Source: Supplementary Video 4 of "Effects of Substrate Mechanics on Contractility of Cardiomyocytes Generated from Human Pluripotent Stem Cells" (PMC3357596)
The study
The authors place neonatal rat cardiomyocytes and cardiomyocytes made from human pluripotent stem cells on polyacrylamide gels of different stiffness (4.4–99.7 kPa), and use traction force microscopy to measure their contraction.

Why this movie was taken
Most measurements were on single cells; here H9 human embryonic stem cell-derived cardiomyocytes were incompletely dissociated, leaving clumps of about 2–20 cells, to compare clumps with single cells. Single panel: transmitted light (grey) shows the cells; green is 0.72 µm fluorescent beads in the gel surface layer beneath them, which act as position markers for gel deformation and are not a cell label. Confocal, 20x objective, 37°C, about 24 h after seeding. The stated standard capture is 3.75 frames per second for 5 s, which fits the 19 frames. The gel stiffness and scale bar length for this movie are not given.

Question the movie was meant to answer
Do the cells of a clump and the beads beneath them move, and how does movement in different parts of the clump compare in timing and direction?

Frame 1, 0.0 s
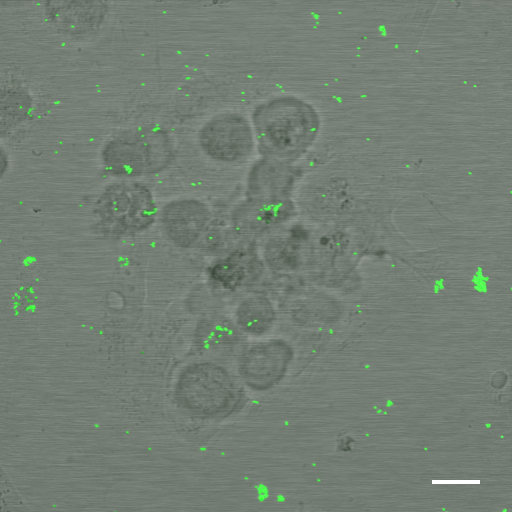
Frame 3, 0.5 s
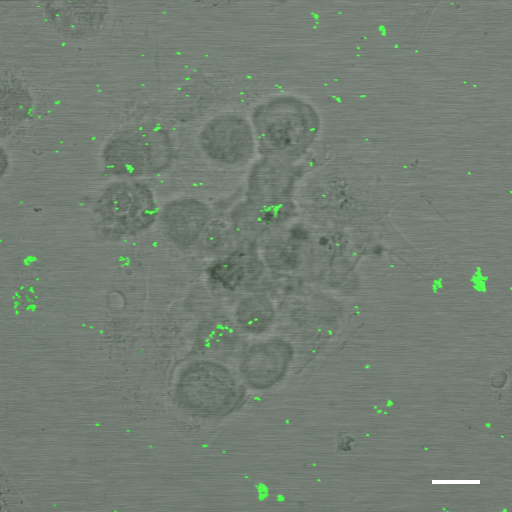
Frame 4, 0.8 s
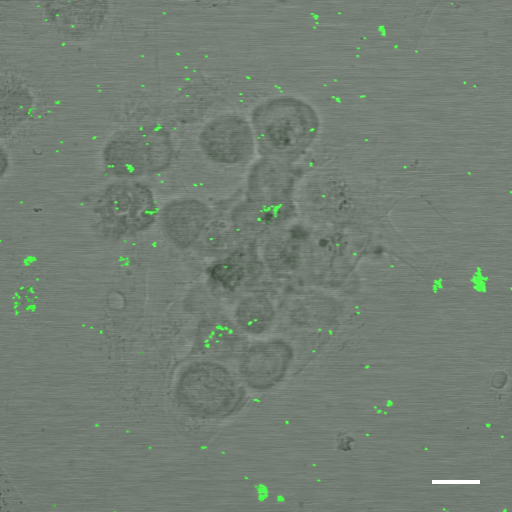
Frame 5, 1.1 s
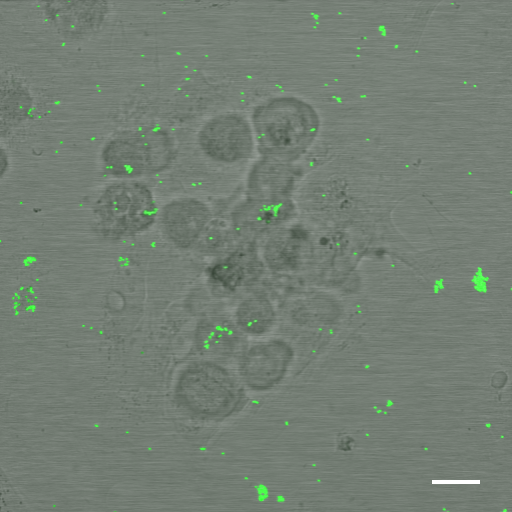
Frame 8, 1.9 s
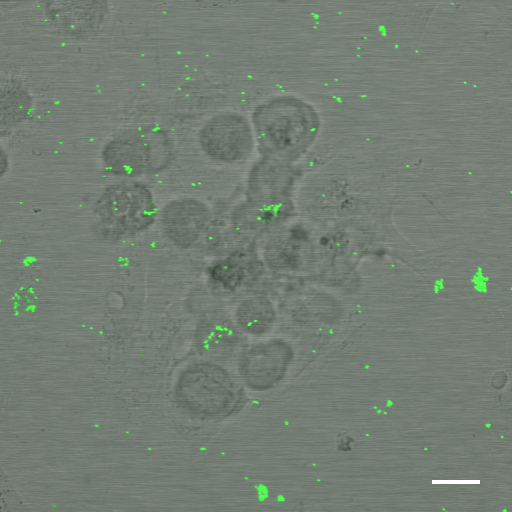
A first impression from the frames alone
A second strong pulling site lies outside the visible clump, probably under a very thin cell sheet. Seen: a bead well outside the rounded and dark cells moves toward the clump in all three beats (peaks near frames 3-4, 11 and 19). Its displacement is about as large as, or slightly larger than, that of the bead aggregate at the process tip. Beads under the granular cell, closer to the clump centre, barely move. A faint concave edge lies between this bead and the process, and it shifts inward and returns with the beats. This qualifies the earlier note that gel displacement is largest at the process tip. Established: spread cells often form concave, actin-lined free edges between discrete adhesions and concentrate traction at the ends. Inference: a nearly invisible lamella joins two peripheral anchors and carries much of the force on this flank, so the force-bearing footprint is larger than the outline seen in transmitted light. A traction mask drawn on the obvious cells would miss it.

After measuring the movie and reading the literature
Faint cell sheet pulls gel beside heart-cell clump
In one beating clump of human heart cells, gel beyond the clump's obvious edge is pulled hard in each of three beats, most likely by a very thin cell sheet that is almost invisible in the raw movie.

This is one flank of one clump, seen over three beats. No stain is available, no other clump movie exists in the set, and none of the three single-cell movies repeats the finding, so cause and generality are untested.

The observation holds. A bead well outside the obvious cells is pulled inward in 3 of 3 beats, by 2.6 to 3.1 pixels against 0.08 pixel of noise and about 1.6 times as far as the bead aggregate at the process tip. It ranks third of 128 beads. The two larger movers are on the left and bottom edges, so this is one of several strong spots round the rim rather than a lone second site.

The sheet the reader guessed at becomes visible after averaging rest frames and removing scan stripes: granular texture reaching about x=440 with a sharp concave edge, which moves inward and back with each beat. Static debris elsewhere stays still.

Does the sheet carry force? I left the bead out and asked whether its neighbours needed force under the sheet. Allowing it improved local prediction in 12 of 12 comparisons, covering three beats and four smoothing strengths, and in 10 of 12 local beads at one setting. At matched smoothing, outline-only forces left this bead 0.87 pixel unexplained, against 0.05 with the sheet and 0.07 in outline-only simulated data.

Several results go the other way. The left-out bead is still missed by about 1.5 to 1.8 pixels with the sheet; its neighbours predict only about half its motion, so it may be partly attached to the cell. Extremely weak smoothing can fit the bead from the outline alone, and a generally widened outline also helps. Four of 40 patches elsewhere improved the overall fit as much, meaning the simple outline may miss force elsewhere too. So force outside the obvious outline is well supported; its exact place and size are not.

A further idea, that the outer sheet is passively stretched, rests on texture scores not far above empty gel and is held at 0.2.

The paper says only that clumps contract together and plots average stress for nine clumps; it draws tractions inside a transmitted-light outline but does not publish this clump's outline or map. Rim loading with stronger pull at concave edges is known in cancer-cell clusters, boundary dependence of force estimates is known, and single heart cells move gel most at their ends. What remains is one modest new instance and a caution about drawing outlines.

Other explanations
1. Passive spread from visible cells and process tip: outline-only forces, bead excluded, predict only 0.33-1.24 px in x of about 2.65 px and fit local beads worse in 12 of 12 comparisons. For it: extreme weak smoothing can fit. About 0.08.
2. Loose bead carried by the cell: debris beside it moves further, and the remaining beads predict only about half its motion, so part of its size may be this. Against: 10 of 12 other local beads independently favour force here. About 0.2 as a contributor, 0.05 as the whole story.
3. Drift, focus, repeated frames or display: low noise, static controls, three repeats. About 0.01.
4. Line-scan timing: could shift apparent rise and decay between upper and lower beads, not the size (inference).
5. Sheet belongs to a separate neighbouring cell: borders cannot be seen; about 0.25, and compatible with the main claim.

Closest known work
Nearest: PMC4046928 (opened). A cancer-cell cluster pulls along its rim as one unit, with larger inward forces at concave edges. Same: rim loading and concave edge. Differs: not beating, not cardiac, no faint sheet beyond the obvious outline.
PMC10719052 (opened): force estimates depend on the assumed cell boundary. Method paper.
PMC5884520 (opened): single hiPSC heart cells move gel most toward and around their ends.
PMC11208611, PMC5874032: seen in search, not opened.
Left as new: one instance in a beating heart-cell clump where a thin sheet beyond the obvious cells carries force.

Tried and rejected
My first draft compared 2.19 px (real data) with 0.07 px (simulation) at different smoothing; replaced with matched smoothing. A check stopped before its empty-gel control; a check supplied one: empty gel gives scattered shifts with scores of 0.26-0.50, so texture tracks with scores in that range are not relied on. Static cell (480,382) also failed to track in a check (0.31-0.48), so it is no control. Outermost edge, rod tip and thin line could not be tracked. Far-bead drift subtraction was dropped because those beads carry beat motion. The unconstrained inversion has the best overall error (0.498) but puts 43% of force outside both masks and has a local error of 0.62, slightly worse than the sheet model. 'A second site' rejected: several edge maxima exist.

